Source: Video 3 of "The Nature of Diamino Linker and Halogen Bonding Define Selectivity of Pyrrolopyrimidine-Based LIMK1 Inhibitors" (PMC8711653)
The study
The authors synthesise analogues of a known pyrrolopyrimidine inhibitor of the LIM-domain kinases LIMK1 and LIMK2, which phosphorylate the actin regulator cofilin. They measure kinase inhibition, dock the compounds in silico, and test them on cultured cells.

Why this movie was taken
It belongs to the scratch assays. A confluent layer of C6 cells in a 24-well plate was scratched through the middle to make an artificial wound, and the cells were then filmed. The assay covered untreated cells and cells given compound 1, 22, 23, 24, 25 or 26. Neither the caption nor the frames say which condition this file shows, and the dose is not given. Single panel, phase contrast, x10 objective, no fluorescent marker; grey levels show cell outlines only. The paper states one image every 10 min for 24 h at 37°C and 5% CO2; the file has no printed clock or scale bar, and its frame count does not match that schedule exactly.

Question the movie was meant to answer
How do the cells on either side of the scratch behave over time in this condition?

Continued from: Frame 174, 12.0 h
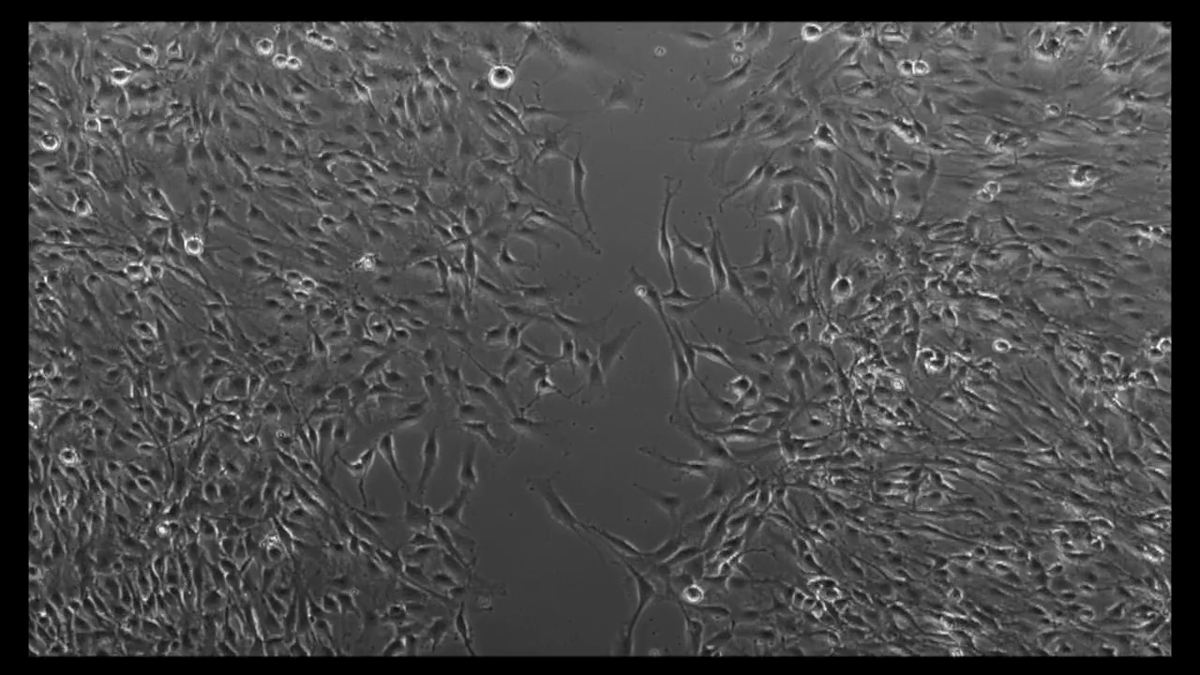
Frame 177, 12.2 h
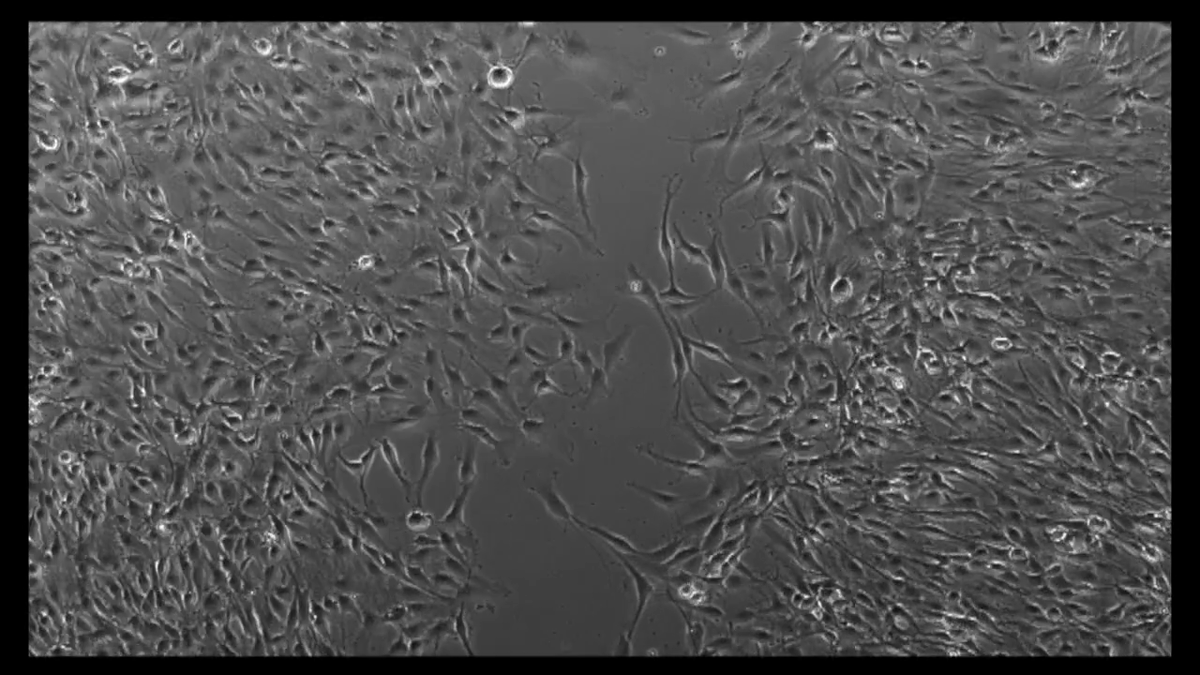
Division is again the most visible change, while the edges close another 3-4% of the remaining gap, about their usual pace for so short a time. The round cell at the base of the lowest right leader's arm becomes a bright two-lobed body, as expected if cytokinesis has begun, while the neighbouring leader stays stretched and nudges its arm tip slightly farther into the gap. In the left sheet, a bright sphere becomes a narrower, elongated body and a nearby cluster flattens; several pairs near the top of both sheets lose their halos too, probably daughters rebuilding adhesions and respreading.

At the lower left margin, a cell newly rounds up where tapered cells converge, yet those neighbours keep their long processes, so rounding need not make adjacent cells retract. On the underside of the left tongue, a cell draws in its process and becomes compact, either a failed protrusion or early rounding.

The upper-left edge cell remains round and undivided after about an hour, so mitotic delay or detachment remains possible.

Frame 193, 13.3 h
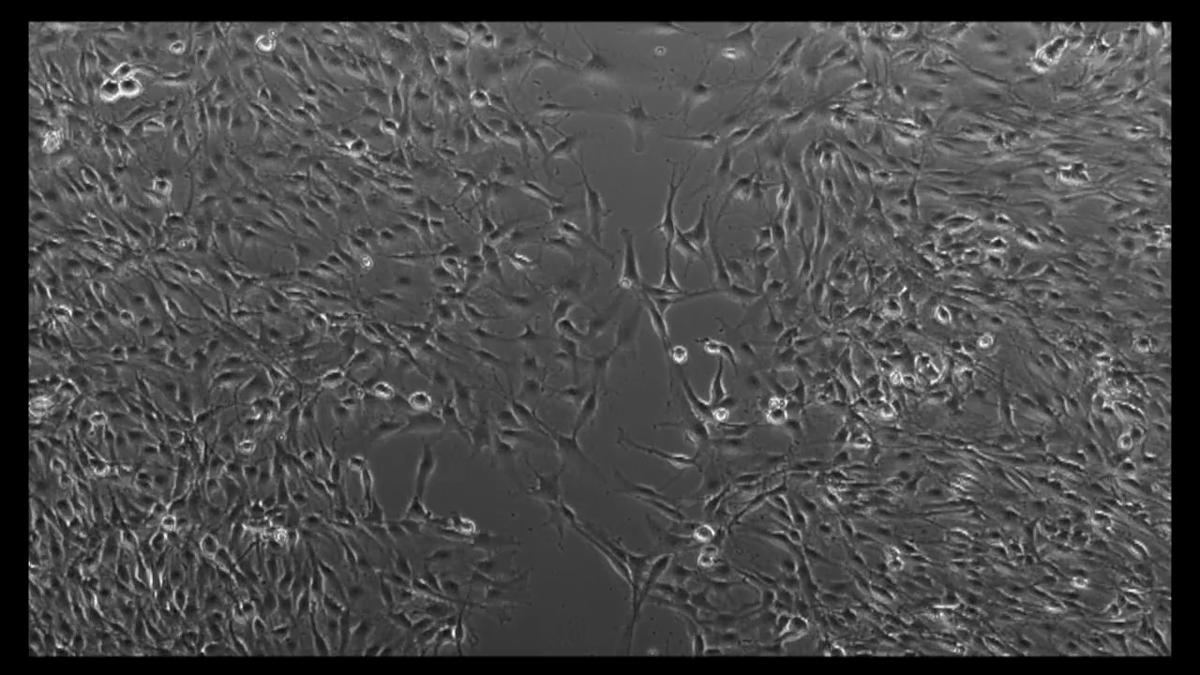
The two fronts are joining into a bridge across the wound while mitosis continues among the leaders. Cells below the left tongue extend until their processes meet or overlap the far-reaching arm of the lowest right leader. Spread cells also now span more of the upper gap, so bare substrate is breaking into pockets, widest at the bottom. Phase contrast cannot show whether the cells have made junctions.

In the right chain, a cell rounded by 12.7 h is two-lobed at 12.9 h, and by 13.3 h has become two separate bright bodies, one already extending a process. This is probably a division, placing two daughters at the front. A tapered lower-left edge cell becomes a sphere by 12.9 h, then elongates by 13.3 h; respreading or cytokinesis would both fit.

The upper-left edge cell looks two-lobed at 12.3-12.4 h, then loses its halo and spreads by about 12.9 h, so it was viable and probably divided after a little over an hour as a sphere. A small bright cell deep in the left sheet stays compact throughout and shrinks, so it may be dying.

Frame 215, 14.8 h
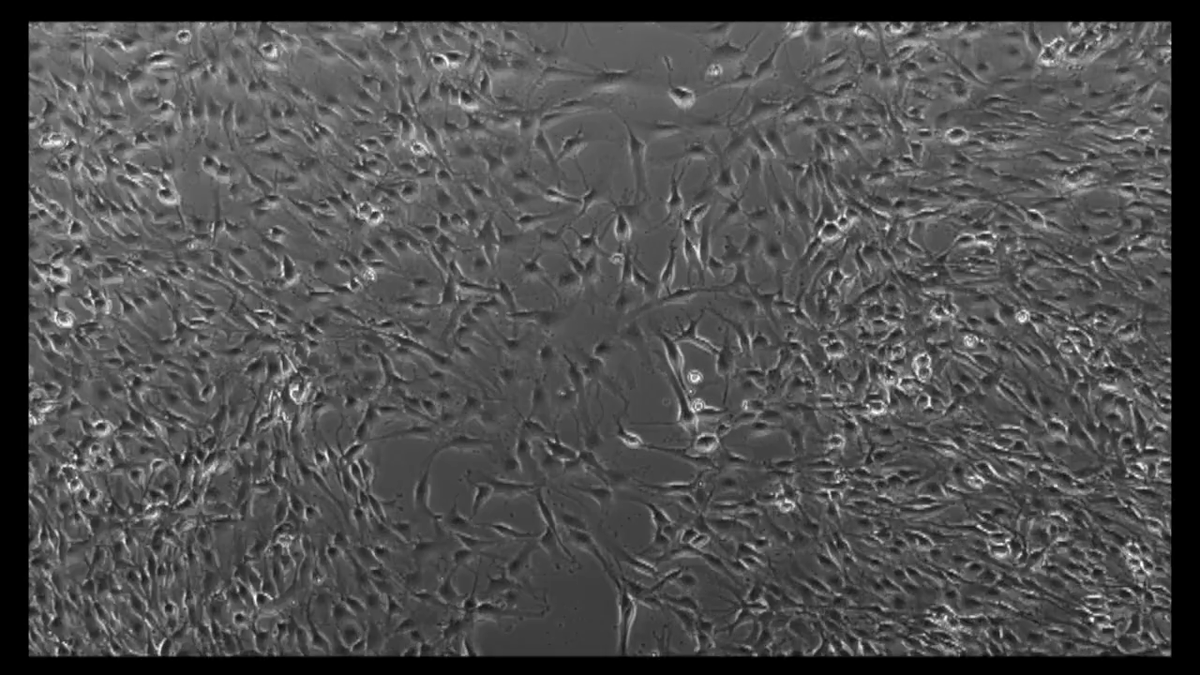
The wound has passed from two facing fronts to a patchwork of pockets, as cells from both sheets fill and thicken the bridge. Below the former left tongue, spread cells interleave with the lower-right leaders. Cells from the lower left extend up to meet them, nearly enclosing one bare pocket and narrowing the gap at the bottom. Continued protrusion probably drives this, but with cells around them the leaders have less free edge to orient to.

Division feeds the closure directly. A cell bordering the lower-left pocket is round until 13.8 h, two-lobed at 14.0 h and flat by 14.3 h. Another, within the bridge, is round at 14.3 h, two-lobed at 14.5 h and loses its roundness by 14.8 h.

Of the two bright bodies beside the right chain, probably sisters, one seems to stay round throughout, so its recovery is delayed or it may be dying. Behind the tongue, a cluster of left-sheet cells turns bright and crumpled from about 14.0 h, perhaps through local contraction or crowding.

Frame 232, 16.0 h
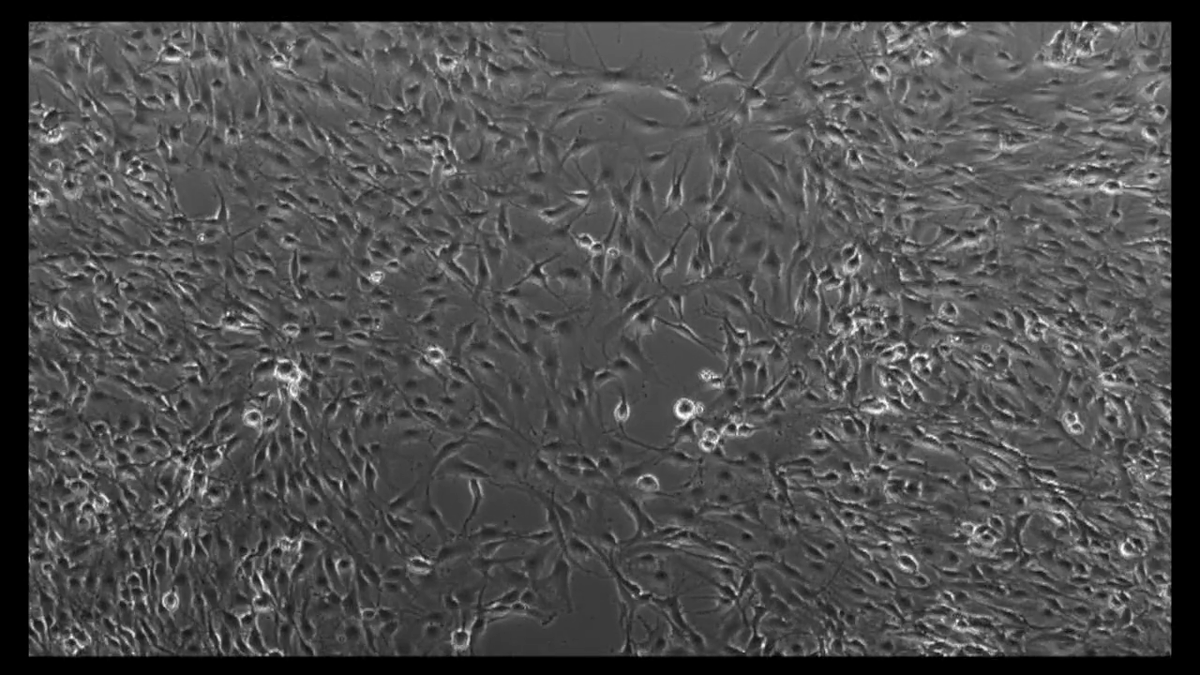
Closure now proceeds mainly by shrinking the remaining pockets, and it is slowing, with only about 5% of the original gap still open. Cells spread from both sides, so the lower pocket becomes smaller and the bottom gap narrows as a fan-like cell pushes in from the left, while bare substrate persists at the top and beside the right chain.

Division continues within the wound: a round cell in the upper gap is two-lobed by 15.4 h and no longer bright by 15.8 h, when spread cells span that area. In the left sheet, another goes from round at 15.0 h to two-lobed at 15.4 h, then respreads.

Part of the right front retracts for mitosis. The slender chain cell, still stretched at about 15.7 h, pulls in its length and is a bright rounded body in the same place one step later, leaving the pocket beside it wider. Just below, a sphere that has been round since about 14.8 h becomes two-lobed at 16.0 h, probably dividing. The two small bright bodies beside the chain stay unspread, so they may be dying.

The crumpled left-sheet cluster becomes rounder and brighter, and a neighbour rounds up. A small bare hole nearby becomes clearer, probably as cells pull apart, so the sheet is loosening locally even as the wound fills.

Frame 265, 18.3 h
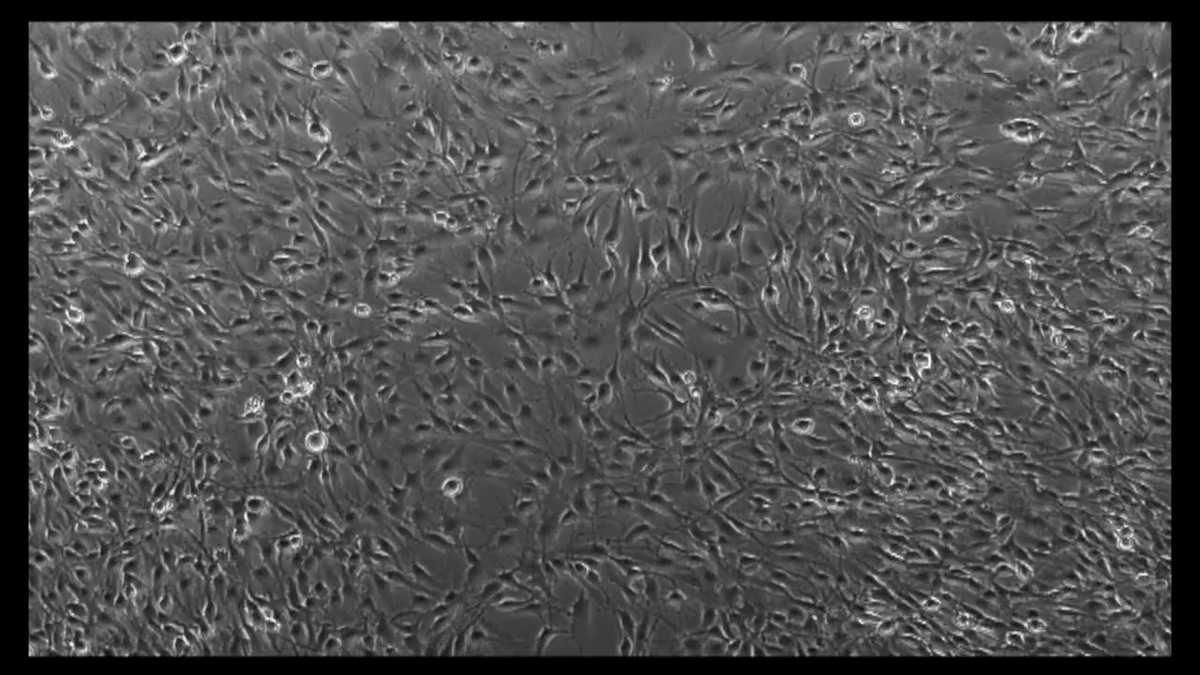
The wound is now almost closed: cells from both sides have covered all but about 1% of the original gap. The lower pocket beneath the bridge fills first. The bottom gap is still clear at 17.2 h and shrinks to small spaces by 18.3 h, while spread cells cross the upper gap mainly late in the interval. Cells in the former wound remain more thinly spaced than the flanking sheets, so coverage has come before confluence. Protrusion and spreading probably closed it, more slowly than before, as there is less free edge left to migrate into.

Division still adds cells there. Left of the bridge, a cell that is round by 16.5 h is two-lobed at 16.7 h and later flattens; bright pairs in the upper wound at 17.2–17.8 h have respread by 18.3 h. The right-chain cell that had rounded up is two-lobed at about 16.3 h and its daughters elongate by about 17 h, so the retraction there was mitotic and brief. The two small bright bodies beside it never spread and are probably dying.

The hole in the left sheet has refilled, so that loosening was temporary. The crumpled cluster there stays bright. Its rounded neighbour is two-lobed by 16.3 h but fails to flatten and looks granular by the end, possibly dying, while a separate cell below the cluster rounds up at about 17.9 h.

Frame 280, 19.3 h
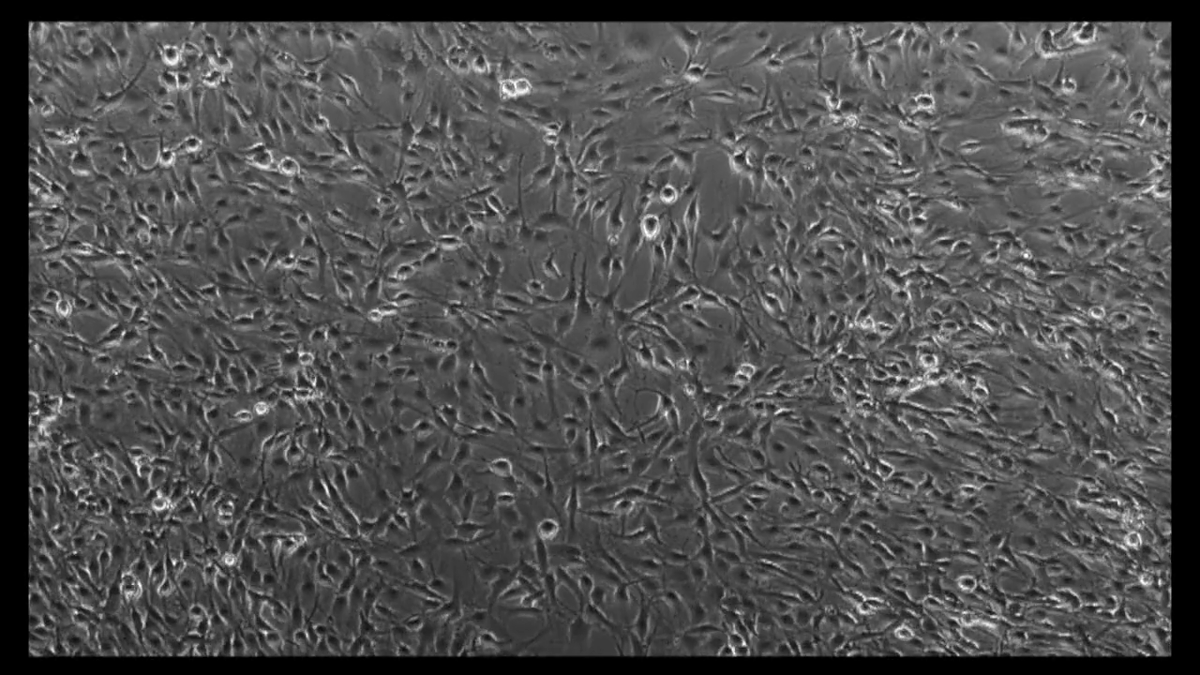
The former wound is shifting from closure to consolidation: with little free edge left, cells mostly rearrange and divide in place. Cells fill more of the remaining spaces at the bottom, but the scar is still sparser than the flanking sheets, and small bare patches persist.

Division is clear on both sides of the old margin. In the left sheet, a cell that is round at 18.6 h becomes two-lobed at 19.0 h, spreads by 19.1 h and has blended into its neighbours by 19.3 h. The sphere left of the bridge is two-lobed at 18.5 h and two flat daughters by 18.6 h, and the one below the left sheet's crumpled cluster does the same at the same time. Two cells in the upper part of the wound and one or two lower down round up, probably for mitosis. A clearer bare patch near the upper two may reflect their retraction.

At the upper left wound margin, an irregular, granular cell at 18.7 h becomes a bright lobed body by 19.0 h and a tight pair by 19.3 h. Division or blebbing before death would both fit.

Beside the crumpled left cluster, the granular body becomes a small round cell next to a flatter one, still compact at 19.3 h, so its fate is open.

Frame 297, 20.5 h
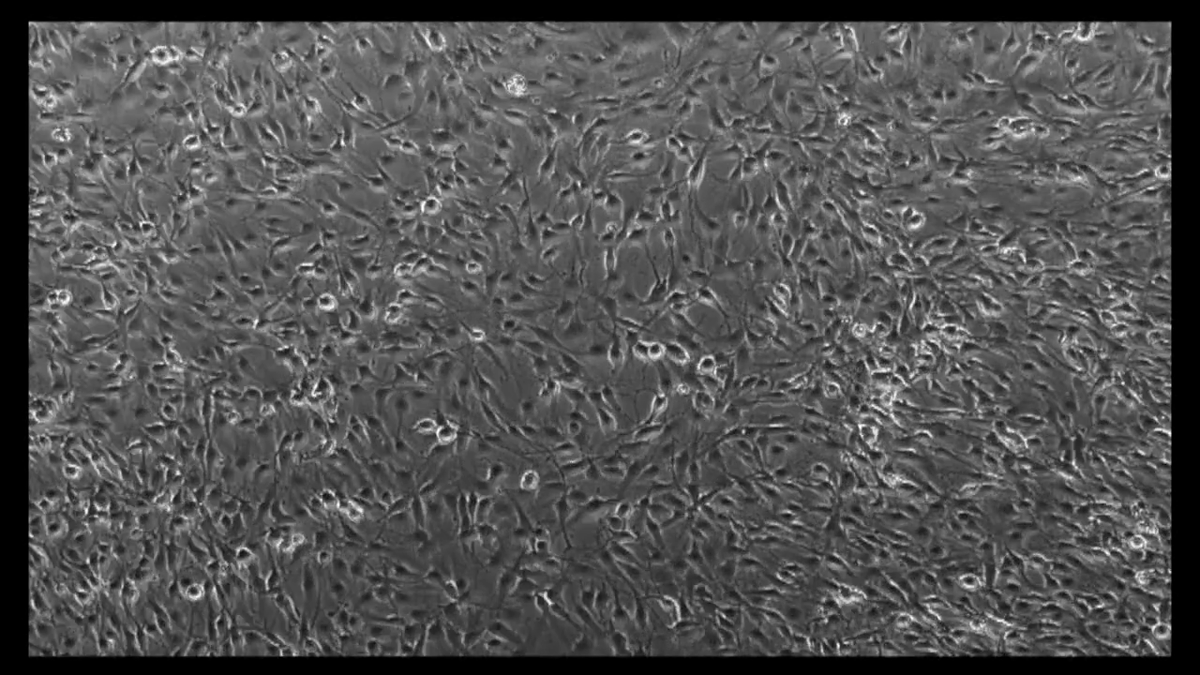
The cells are now consolidating the closed wound: they keep dividing, and the last bare patches fill. Slender cells extend through most of the clear patch in the upper wound, and more cells cover the bottom, so the scar increasingly resembles the flanking sheets. With little free edge left, local spreading and added daughters probably contribute more than directed advance.

In the left sheet, a rounded cell is two-lobed at 19.5 h and no longer bright by 19.7 h. Another is round at 19.7–20.1 h, elongates by 20.3 h and then flattens, so it has probably divided too. The two upper-wound spheres lose their roundness, one after appearing two-lobed at about 20.1 h, which supports mitosis over death. Left of the bridge, a round cell becomes a bright pair, while several cells round up around the bridge's right side by 20.5 h.

The bright pair at the upper left wound margin draws together into one granular body by about 20 h and does not respread, so it is probably dying.

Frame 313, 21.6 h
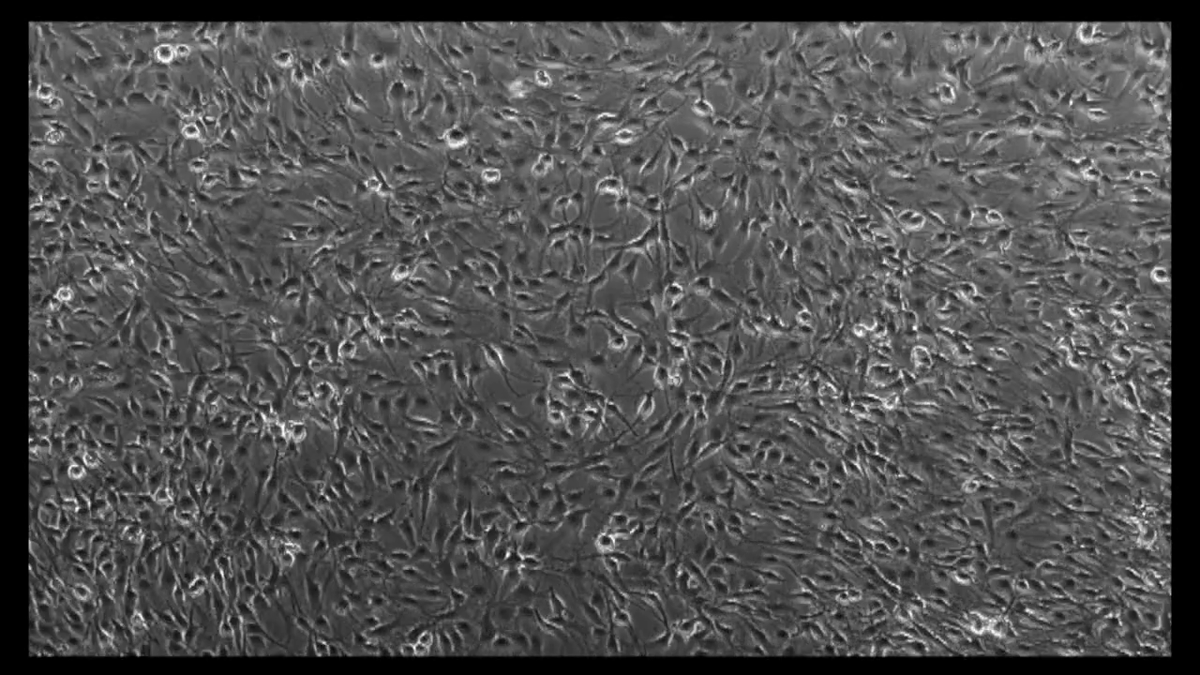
The cells keep consolidating the closed wound through division and local rearrangement, with no directed front left. Most of the spheres around the bridge's right side lose their roundness by about 20.9 h, and the bright pair left of the bridge also respreads, supporting mitosis. In the upper wound, another cell is round at 20.7–20.8 h and looks two-lobed at 21.0 h before blending in. Several more round up there by 21.4 h, as does one lower in the scar; their outcome is not yet visible. In the bridge itself, bright, compact cells begin to gather from about 21.2 h. Small bare spaces remain, so rounding and respreading probably still shift local coverage.

In the left sheet, bright, compact cells beside a small hole elongate from about 20.8 h, and the hole shrinks and is covered by 21.6 h. Renewed protrusion probably filled it, although bright cells cluster below it again at the end.

The granular body at the upper left wound margin stays compact and bright without respreading, strengthening the case for death. In the left sheet, one round cell stays undivided throughout, so mitotic delay or detachment remains possible.

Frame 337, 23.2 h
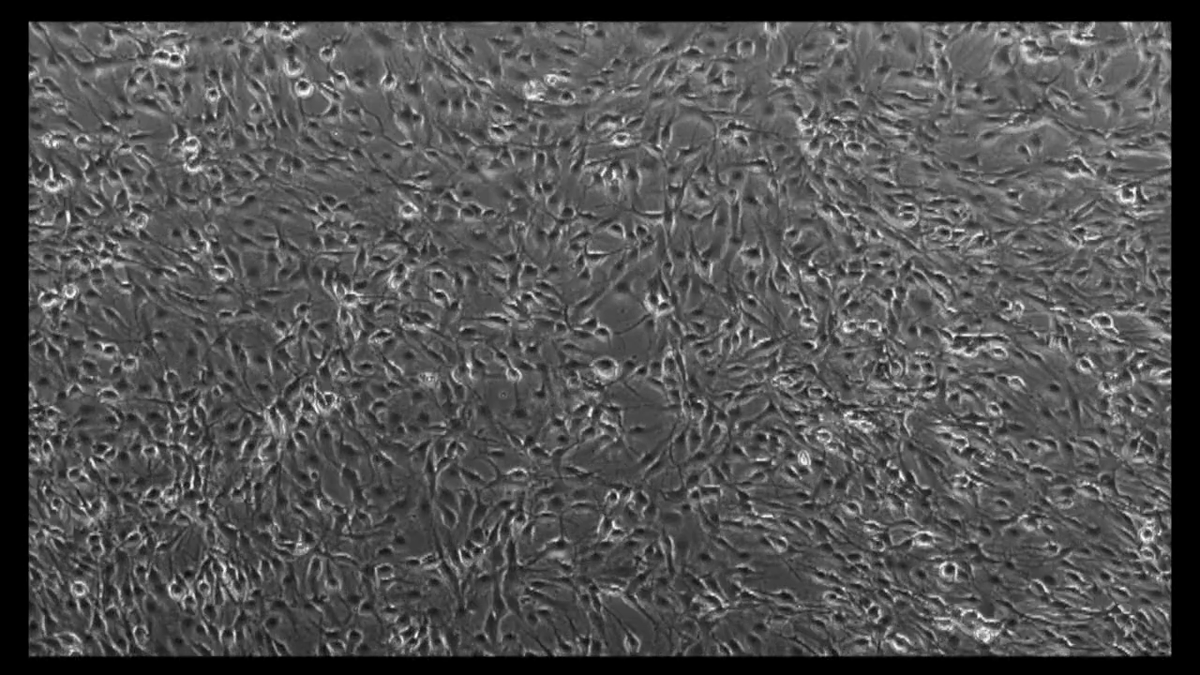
The cells keep turning over and rearranging within the closed wound, so coverage is dynamic rather than final. A patch in the middle of the former bridge becomes clearer from about 22.1 h as a cluster of bright cells there disperses. It is still bare at 23.2 h, when a new sphere appears beside it. Cells there are probably elongating, shifting and retracting for mitosis faster than neighbours fill the space, so a patch can reopen after the wound has closed.

Most of the earlier spheres in the upper wound lose their roundness, as does the one lower in the scar by 22.1 h, supporting mitosis. On the bridge's right side, two adjoining bright cells at 22.1–22.4 h elongate by 22.7 h, consistent with daughters respreading.

In the right sheet, an oval bright body persists from 22.4 h, perhaps dying or arrested. The granular body near the upper-left margin also persists unspread, now with a second small round body beside it. With no directed front left, this stage says little about migration speed.

